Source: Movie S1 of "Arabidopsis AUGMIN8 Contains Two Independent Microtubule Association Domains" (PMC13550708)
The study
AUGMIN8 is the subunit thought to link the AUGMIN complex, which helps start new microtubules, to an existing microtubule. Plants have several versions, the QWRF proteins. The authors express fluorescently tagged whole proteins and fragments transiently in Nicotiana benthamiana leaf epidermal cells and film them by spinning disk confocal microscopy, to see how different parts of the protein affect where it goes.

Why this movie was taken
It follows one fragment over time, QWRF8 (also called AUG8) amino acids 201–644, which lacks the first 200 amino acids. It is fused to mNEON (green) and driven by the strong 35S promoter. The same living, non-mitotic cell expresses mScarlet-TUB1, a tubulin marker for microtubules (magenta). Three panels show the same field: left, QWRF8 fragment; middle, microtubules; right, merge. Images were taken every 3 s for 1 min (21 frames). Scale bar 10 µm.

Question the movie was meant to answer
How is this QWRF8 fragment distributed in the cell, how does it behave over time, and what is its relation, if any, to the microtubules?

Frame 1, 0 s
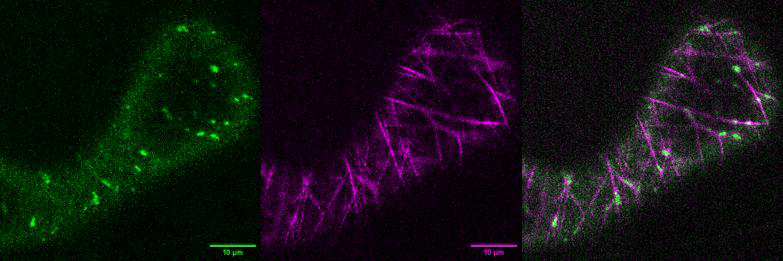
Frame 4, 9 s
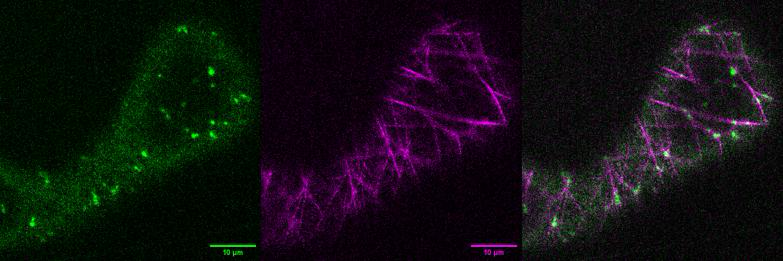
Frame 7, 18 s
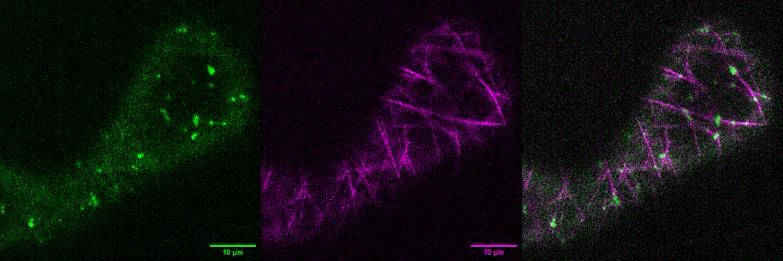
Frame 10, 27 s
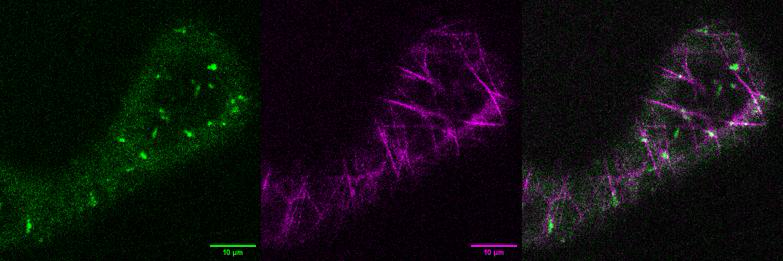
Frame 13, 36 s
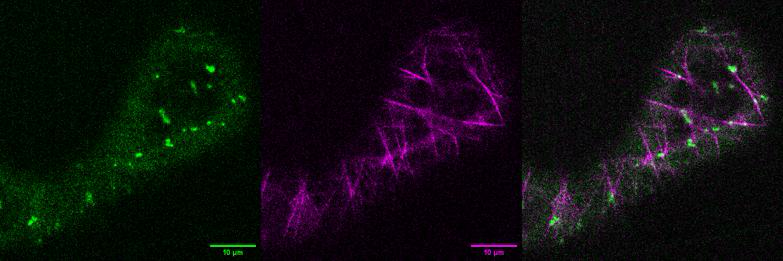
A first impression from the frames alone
Two kinds of fragment structure: small fixed dots on microtubules and larger deformable bodies. Seen: the corner pair, V spot and outer-filament spot are small, round, overlap tubulin and barely change for 60 s; the pair keeps a nearly constant spacing of roughly 3 micrometres by eye. The larger bodies change outline, pivot, gain material or travel, and often lie beside filaments. Inference: pooling all as 1-2 micrometre bodies may hide two states, such as lattice-bound complexes and condensates, aggregates or organelle-associated protein. Only the small class may report true microtubule targeting.

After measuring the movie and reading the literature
Fixed dots and moving clumps: one graded family?
In one leaf cell, small dots of a truncated microtubule-linker protein stay fixed on microtubules for a minute while most larger clumps move or change shape, but their sizes and behaviours overlap and one large clump stays joined to a fixed dot, so two separate kinds of structure are not shown.

The claim had two parts. The first, that some small dots stay fixed on microtubules while larger bodies move or deform, is largely right in this single cell. After removing about 1.2 µm of drift, 4 of 4 named dots stay within 0.11-0.26 µm RMS for a minute, and the corner pair keeps 2.94 ± 0.13 µm. They sit on raised tubulin that bleed-through cannot explain. Larger bodies pivot, stretch and travel, but 4 of 13 hold still.

The second part, that these are two kinds of structure, is not shown. No test that could decide it, such as bleaching or organelle markers, can be run here. Among 24 tracks, neither size nor signal favours two groups (p = 0.32, 0.49), and tubulin overlap follows neither size nor mobility. That test misses broad classes (power 0.13 in one simulated case), so two states remain possible. In their favour, 5 small fixed bodies lie on tubulin and no large fixed one does, and size correlates weakly with mobility. Against them, 3 small fixed bodies are off tubulin and 3 small ones move. The roundness of the dots tells nothing, since they are as wide as the imaged filaments.

Some larger bodies may join both appearances. One does so clearly: its head stays at a filament crossing throughout, its tail swings and brightens, and tubulin is higher at the head in 19 of 20 frames. A second shows a knob in only 3 of 21 frames. As a general rule this failed the stricter check: a loose test gave 11 of 13 bodies, but only 3 were individually below 0.05, and comparison with each body's own brightest point gave 5 of 7. A third candidate was withdrawn after negative results.

The best account, inferred, is one graded family of assemblies attached to microtubules to different extents. Tethering, loading and the pull of streaming are untested, and projection overlap is possible.

The source paper already describes these bodies as discontinuously associated with microtubules or streaming with stops, citing this movie, and suggests condensate-like properties. Its figures could not be opened. Anchored tails with moving bodies are known for Golgi. What remains is a modest description from one minute of one cell expressing a truncated protein from a strong promoter.

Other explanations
(a) Two discrete states, lattice-bound complexes versus condensates or aggregates: 27%. For: 5 small fixed bodies on tubulin and no large fixed one; area-mobility rho 0.44; low power to reject it. Against: small fixed dot (85,213) off visible tubulin, raw peak rising 81 to 145; no separation in size or signal. (b) Large bodies carry organelles and dots are true targeting: 13%. For: streaming-like travel; Golgi tails anchored to microtubules are known (PMC10656550). Against: nothing direct; no marker was imaged. (c) Imaging alone (blur, threshold, focus, bleed-through) makes one population look like two: 5%. For: dots at blur limit. Against: mobility differences persist after drift correction; bleed-through is small.

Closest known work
Nearest: PMC13550708 (source, opened): same movie; bodies associating with microtubules or streaming with stops, and a condensate reading. Left as new: per-body numbers, the lack of demonstrable classes, and one clear body with a fixed tubulin-rich head and mobile tail. PMC10656550 (opened at passages): Golgi membrane tails anchored on cortical microtubules while the Golgi moves along actin; same geometry, different cargo, so the geometry is not new. PMC13680970 (opened at passages): mitochondria artificially bound to microtubules in N. benthamiana pause longer and elongate; same system, different objects. PMC7901996 and PMC10323247: opened by keyword only, no relevant bodies found. PMC6959270: abstract opening only; TPX2-tubulin condensates on microtubules.

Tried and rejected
Drift as the cause of mobility differences: rejected. Bleed-through as the cause of overlap: rejected. Two clusters from tracks: not significant, limited power. BIC on detections: not independent. Traveller feeding the pair dot in frame 12: rejected, 6168 returns to 3085. 'Most larger bodies pivot on a microtubule point': 11 of 13 in the loose test, but only 5 of 7 in the stricter one and 3 of 13 individually below 0.05, so dropped as a general claim. The body leaving the thin filament at (131,188) between frames 11 and 13 was first counted as a hybrid; its weak dot was already visible beside it, and its pivot tests are negative (-2, -11), so it was withdrawn. Size versus overlap: no trend (rho 0.01 per detection), although the 0.90-1.61 µm² quartile overlaps most, 64%, because it contains the named dots repeatedly (inference). The mobile small track near (168,113) may be a linking error.

